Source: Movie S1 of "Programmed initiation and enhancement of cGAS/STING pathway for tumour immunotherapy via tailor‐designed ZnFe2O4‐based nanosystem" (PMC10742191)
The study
The authors build zinc-iron oxide nanoparticles loaded with low-dose paclitaxel and coated with cancer cell membrane (ZnFe2O4-PTX@CCM). They are designed to respond to glutathione inside tumour cells. The authors test uptake, ion content and cGAS/STING signalling in cultured cells, and tumour growth in mice.

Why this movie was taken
It accompanies the measurements of zinc and iron ions inside cells. Cells treated with ZnFe2O4-PTX@CCM, probably the mouse melanoma line B16F10 used in the neighbouring experiments, are imaged for Zn2+. One panel, red and blue on black, 60 frames. The available text does not name the zinc probe or say what either colour reports; blue is Hoechst-stained nuclei in the paper's related uptake images, and red may be the zinc signal, but neither is confirmed here. Frame interval, time since treatment and scale are not given.

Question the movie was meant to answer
Does the Zn2+ signal in the cytoplasm of treated cells change over the recording, and if so, how?

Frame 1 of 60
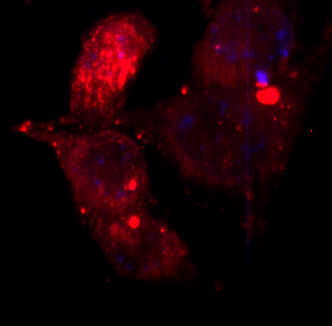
These are probably B16F10 melanoma cells that have taken up membrane-coated zinc-iron oxide particles. Tumour cells normally keep free Zn2+ very low by binding it to metallothionein, exporting it and storing it in vesicles. Particles that enter by endocytosis should pass through endosomes and lysosomes, where acid, and glutathione once they meet it, could dissolve the oxide and release Zn2+. The recording asks whether that release raises cytoplasmic Zn2+, which matters because free zinc enhances cGAS activity by promoting its condensation with DNA (PMC9417938).

If the stronger signal is the zinc probe, the cells already differ widely in zinc load. One cell is packed with bright granules, while its neighbours hold only a weak diffuse cytoplasmic signal and a few intense puncta, probably endolysosomes or particle clusters. The diffuse signal is weaker over the nucleus in at least one cell, so most of it lies in the cytoplasm. The likely DNA stain gathers in scattered foci within the nuclei, resembling the chromocentres of mouse cells and so fitting a mouse line. The lower cell seems to hold two nuclei: a very faint DNA-stained oval with foci on its rim lies beyond the round bright body, as well as the clearer nucleus above it. Where two cells meet, a large, very bright body lies against a compact DNA-stained one; this could be a particle aggregate or a dying-cell fragment. The granule-filled cell may be heavily loaded or simply damaged and over-stained; one frame cannot separate these.

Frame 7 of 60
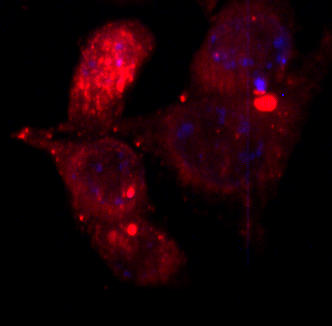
The treated cells already show a rise in diffuse cytoplasmic probe signal: over the upper and large cells it climbs by about one sixth, and in the lower cell by about 5%. That is the direction zinc release would give, but the DNA stain rises faster, by about a third in the upper and large nuclei, so the cells may simply still be taking up both dyes. The compact DNA-stained body was bright from the start, as expected if it stained more readily than the intact nuclei.

The section through the cells is also changing. Small puncta in the large cell fade, and the faint second nucleus in the lower cell loses some of its rim foci even as the other nuclei brighten. A small focal shift explains both, so fading puncta cannot be read as vesicles emptying zinc. The whole group drifts together by about a tenth of the large nucleus's width, fastest in the first few frames, which looks like the specimen settling and not crawling.

The clearer nuclear shadow supports the earlier view that the diffuse signal is mainly cytoplasmic, now in a second cell. The large bright bodies and the granule-filled cell keep most of their signal, so no wholesale discharge of these stores is visible.

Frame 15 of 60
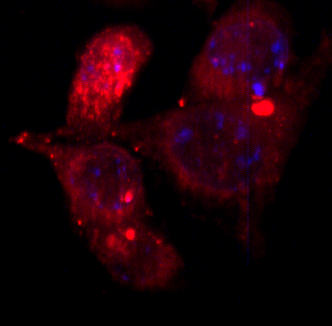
The cells' diffuse cytoplasmic probe signal keeps rising, by roughly 13% in the upper and large cells over this interval, while the lower and granule-filled cells barely change. No burst accompanies it. The DNA signal climbs again in every nucleus, in the fine nucleoplasm as well as the foci, so the nuclei are brightening as a whole and not just coming into sharper focus. Continued uptake of the DNA dye is the likeliest cause; in living cells the rate of Hoechst uptake depends on cell type and dose (PMC6123973). The zinc probe may still be loading too.

Puncta at the cell edges, along the thin process and within the granule-filled cell keep their places relative to one another, apart from slight fading, while the whole group drifts together. In living cells, endolysosomes usually jiggle and run along microtubules within seconds. Such stillness suggests that little time passes between frames, or that the cells are fixed.

In the lower cell, DNA signal now overlaps the bright body at the nuclear margin, probably because a chromatin focus beside or beneath it has become visible; zinc entering the nucleus is not shown. The second nucleus there has lost its distinct rim and most of its first foci, which brightening alone cannot do, so a focal change is also under way. The large stores remain bright.

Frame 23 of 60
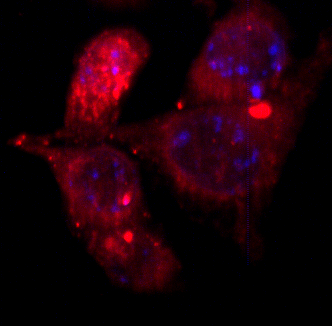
The diffuse probe signal in the upper and large cells creeps up by a further 7-10%, more slowly than before, while the lower and granule-filled cells stay level. The large bodies remain very bright with no halo spreading from them. If these are loaded endolysosomes or particle aggregates, they are not visibly feeding the cytoplasm around them; continued probe uptake, slow zinc release spread through the cell, or a thicker part of the cell coming into focus could each explain so even a rise.

The same chromatin foci persist in the upper and large nuclei and grow steadily brighter. A small probe-positive spot over one upper-nucleus focus fades, as do some puncta in the large cell. The granule-filled cell also loses some of its sharpest puncta. Brightening DNA fits dye uptake, whereas fading puncta fit a gradual focal change better than coordinated vesicle emptying, though bleaching of the probe is possible.

The lower cell may be two overlapping cells or one binucleate cell: a different set of DNA foci now shows in the second dim area beyond the round bright body, which would place that body between two nuclei.

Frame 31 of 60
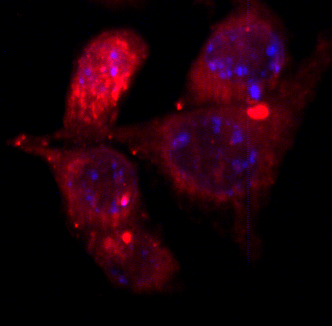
The diffuse probe signal rises again by about 6-8% in the upper and large cells, while the probable zinc stores stay loaded. The granule-filled cell keeps its average brightness. The big body between the upper two cells stays very bright, though its outline shrinks slightly and its upper edge becomes more notched. The cytoplasm beside it brightens only in step with the rest of the large cell, so the body is not acting as a visible source of zinc. Its shrinking outline could be another level through the same body or mild bleaching; its signal is saturated, which could hide a modest loss.

The nuclei are changing shape in the section as well as brightening. Chromatin foci on opposite sides of several nuclei lie slightly closer together, while puncta on the attached cell edges keep their spacing, so this is not a change of magnification. The plane may be climbing through dome-shaped nuclei, or the nuclei may be contracting. Fine DNA spots along the large nucleus's upper margin become clearer, probably heterochromatin at the nuclear periphery. In the lower cell, several faint foci now stand out in the dim area beyond the round body, strengthening the case for a second nucleus there. Independent vesicle traffic remains undetected.

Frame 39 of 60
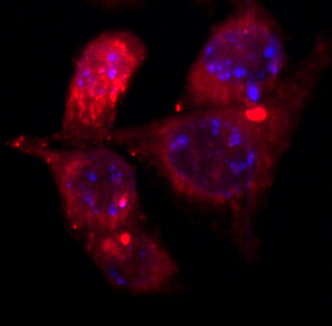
The diffuse probe signal in the upper and large cells rises by another 6% or so, with no burst of release. The granule-filled cell keeps its average brightness, though its granules blend further into an even signal. The large body between cells remains very bright but looks slightly flatter, with no halo of its own. DNA signal strengthens in every nucleus, and faint foci inside the upper nucleus become easier to see. With both dyes gaining at once, continued staining is at least as good an explanation as zinc release; focal change alone would hardly brighten nuclei lying at different heights together.

The compact DNA-stained body just outside the upper nucleus stays sharp and keeps its place beside that nucleus. It could be a micronucleus or nuclear bud as well as a dying-cell fragment. In breast cancer cells, cGAS-bound micronuclei appear within a day of paclitaxel treatment (PMC6959316). That would put a possible cGAS target close to a probe-bright, possibly zinc-rich body, but this movie does not show cGAS.

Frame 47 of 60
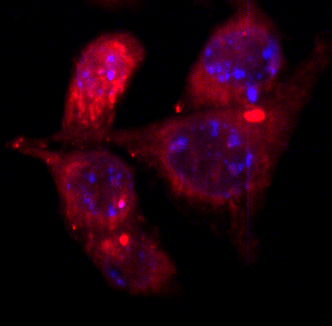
The diffuse probe signal in the upper and large cells is still edging up, now by only about 5%, with no visible burst. The large body between cells stays bright, although the saturated part of it shrinks. The bright body at the lower nucleus's margin also looks slightly smaller, but no signal spreads from it; focus or mild bleaching could explain that. The brightest granules in the granule-filled cell dim a little as well, while that cell's average signal hardly changes.

Every nucleus gains DNA signal at much the same pace as before, whereas the probe's rise has slowed since the start. The two signals therefore do not share one time course. The steady DNA gain fits dye still entering the cells. The slowing probe rise could be probe loading nearing completion, focal settling, or zinc release approaching balance with buffering.

A rising signal does not prove that particles are releasing zinc, and a slowing one does not mean they have stopped: metallothionein binding and export could match continuing release. Separating these would need untreated cells and a zinc chelator such as TPEN, which would also test whether the signal is really zinc.

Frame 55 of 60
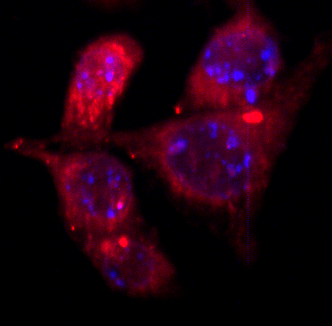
The probe's rise has nearly levelled off: the diffuse signal gains only 2-4% in the upper and large cells, and the large body between the upper two cells stays bright without feeding a halo around it. The lower cell gains a similar amount. The granule-filled cell keeps its overall pattern, though its brightest granules dim further, so neither a burst of zinc release nor vesicle traffic is detectable.

The clearest gain is in the lower cell. Beyond the round bright body, a DNA-stained rim and sharper chromatin foci now outline an oval area of weak probe signal, making a second nucleus convincing. Dye uptake is brightening this nucleus along with all the others, and a slow focal shift has probably brought this level of it into view, since its foci differ from those seen at the start. No boundary separates the two nuclei, so this could be one binucleate cell or two overlapping cells. Paclitaxel can leave tumour cells multinucleate after failed mitosis, but untreated melanoma cells can also be binucleate, so the drug's role here is a guess.

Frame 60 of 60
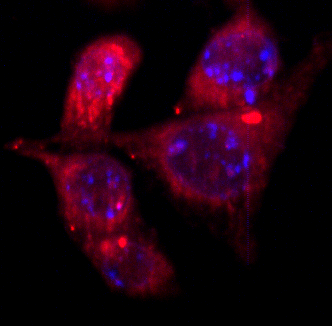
The cells end the recording with their diffuse probe signal almost steady over the last few frames, and the large body between the upper two cells is still bright with no halo. Puncta and chromatin foci hold their local arrangement as the whole group slips slightly, so this displacement is specimen drift, not migration. The oval rim in the lower cell persists, which makes a second nucleus very likely.

Over the whole movie, though, the diffuse signal has risen by about three quarters in the upper cell and four fifths in the large one, by a quarter in the lower cell and hardly at all in the granule-filled cell. Most of this came early. DNA signal rose three- to five-fold in the nuclei over the same frames, at a steady rate, so dye was probably still entering the cells and the probe may have been too. Focal settling may add to it. Chromatin foci on opposite sides of several nuclei also ended about a tenth closer together, while puncta on attached edges kept their spacing; contraction of stressed cells or a section higher in domed nuclei could do this.

If the probe does report zinc, a real cytoplasmic rise is possible but not separated from loading. The movie cannot show whether treatment raised zinc, or whether cGAS responded.

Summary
These cells, probably B16F10 melanoma, should take up the coated particles by endocytosis. Acid and glutathione could then dissolve the oxide and release Zn2+, which metallothionein, vesicles and exporters would buffer. From other work, free zinc enhances cGAS activity by promoting its condensation with DNA (PMC9417938). If the stronger signal is the zinc probe, it shows a diffuse cytoplasmic pool, puncta, a few large bright bodies and one heavily loaded cell.

Frame intervals are unknown, so times are frame numbers. The diffuse probe signal rises throughout, fastest from frames 1 to 15 and almost level by frame 55. Over the same frames the DNA signal climbs at a steady rate, three- to five-fold, in every nucleus. Many small puncta fade, the brightest granules of the granule-filled cell dim, and the outline of the large body between cells shrinks. Neighbouring puncta keep their arrangement as the group drifts, fastest at the start. Two processes probably overlap: dyes still entering the cells, and a slow focal shift.

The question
The movie answers this only partly. The diffuse signal does change: by frame 60 it has risen about 75% in the upper cell, 80% in the large cell and 25% in the lower cell, without a burst. Beside the large body it rises only in step with the rest of that cell, so no local source is visible. The granule-filled cell keeps nearly the same average while its granules blend into a more even signal.

The rise is not proof of more zinc. The DNA stain's steady gain, in nucleoplasm as well as foci, points to continuing dye uptake, and the zinc probe may also still have been loading. The early, slowing part of the probe's rise coincides with the fastest drift, so focal settling may contribute. DNA dye leaking into the probe channel would not explain a rise in the cytoplasm. Slow zinc release fits too. Probe identity, timing, untreated cells and a TPEN control are missing.

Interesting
1. Chromatin foci on opposite sides of four nuclei move about 8-13% closer together, while puncta on attached cell edges keep their spacing. Some neighbouring foci do not converge, and the same flank recedes on most cells, so a section climbing through domed nuclei may explain much of it. True contraction, from light damage, drug stress or a saltier medium, would look similar. I am confident of the change but not its cause. Depth stacks at each time, with and without the particles and the DNA dye, would separate these.

2. A compact DNA-stained body sits beside the upper nucleus and a very bright probe-positive body. It could be a micronucleus, perhaps paclitaxel-induced; in breast cancer cells, paclitaxel produces cGAS-bound micronuclei (PMC6959316). It is brightly stained from frame 1, before the nuclei fill in, which also fits a dying-cell fragment. The proximity is clear; its identity is uncertain. Three-dimensional imaging with lamin B1, cGAS and a particle label, with and without paclitaxel, would test this.

3. The lower cell probably contains two nuclei. The second is faintly outlined in frame 1, blurs by frame 15 and returns clearly by frame 55 with different foci, good evidence of a focal shift. This could reflect failed division or two overlapping cells. I am confident of the second nucleus, but not of a shared cytoplasm. A membrane stain with depth imaging, then counts across drug and vehicle groups, would separate these.

4. The granule-filled cell loses discrete granules and becomes more even, while short streaks near its base persist. A changed plane or bleaching may explain this; leakage from lysosomes into the cytoplasm would look similar. The pattern change is clear; its cause is not. Lysosomal and viability markers, with fixed focus and TPEN, would help.

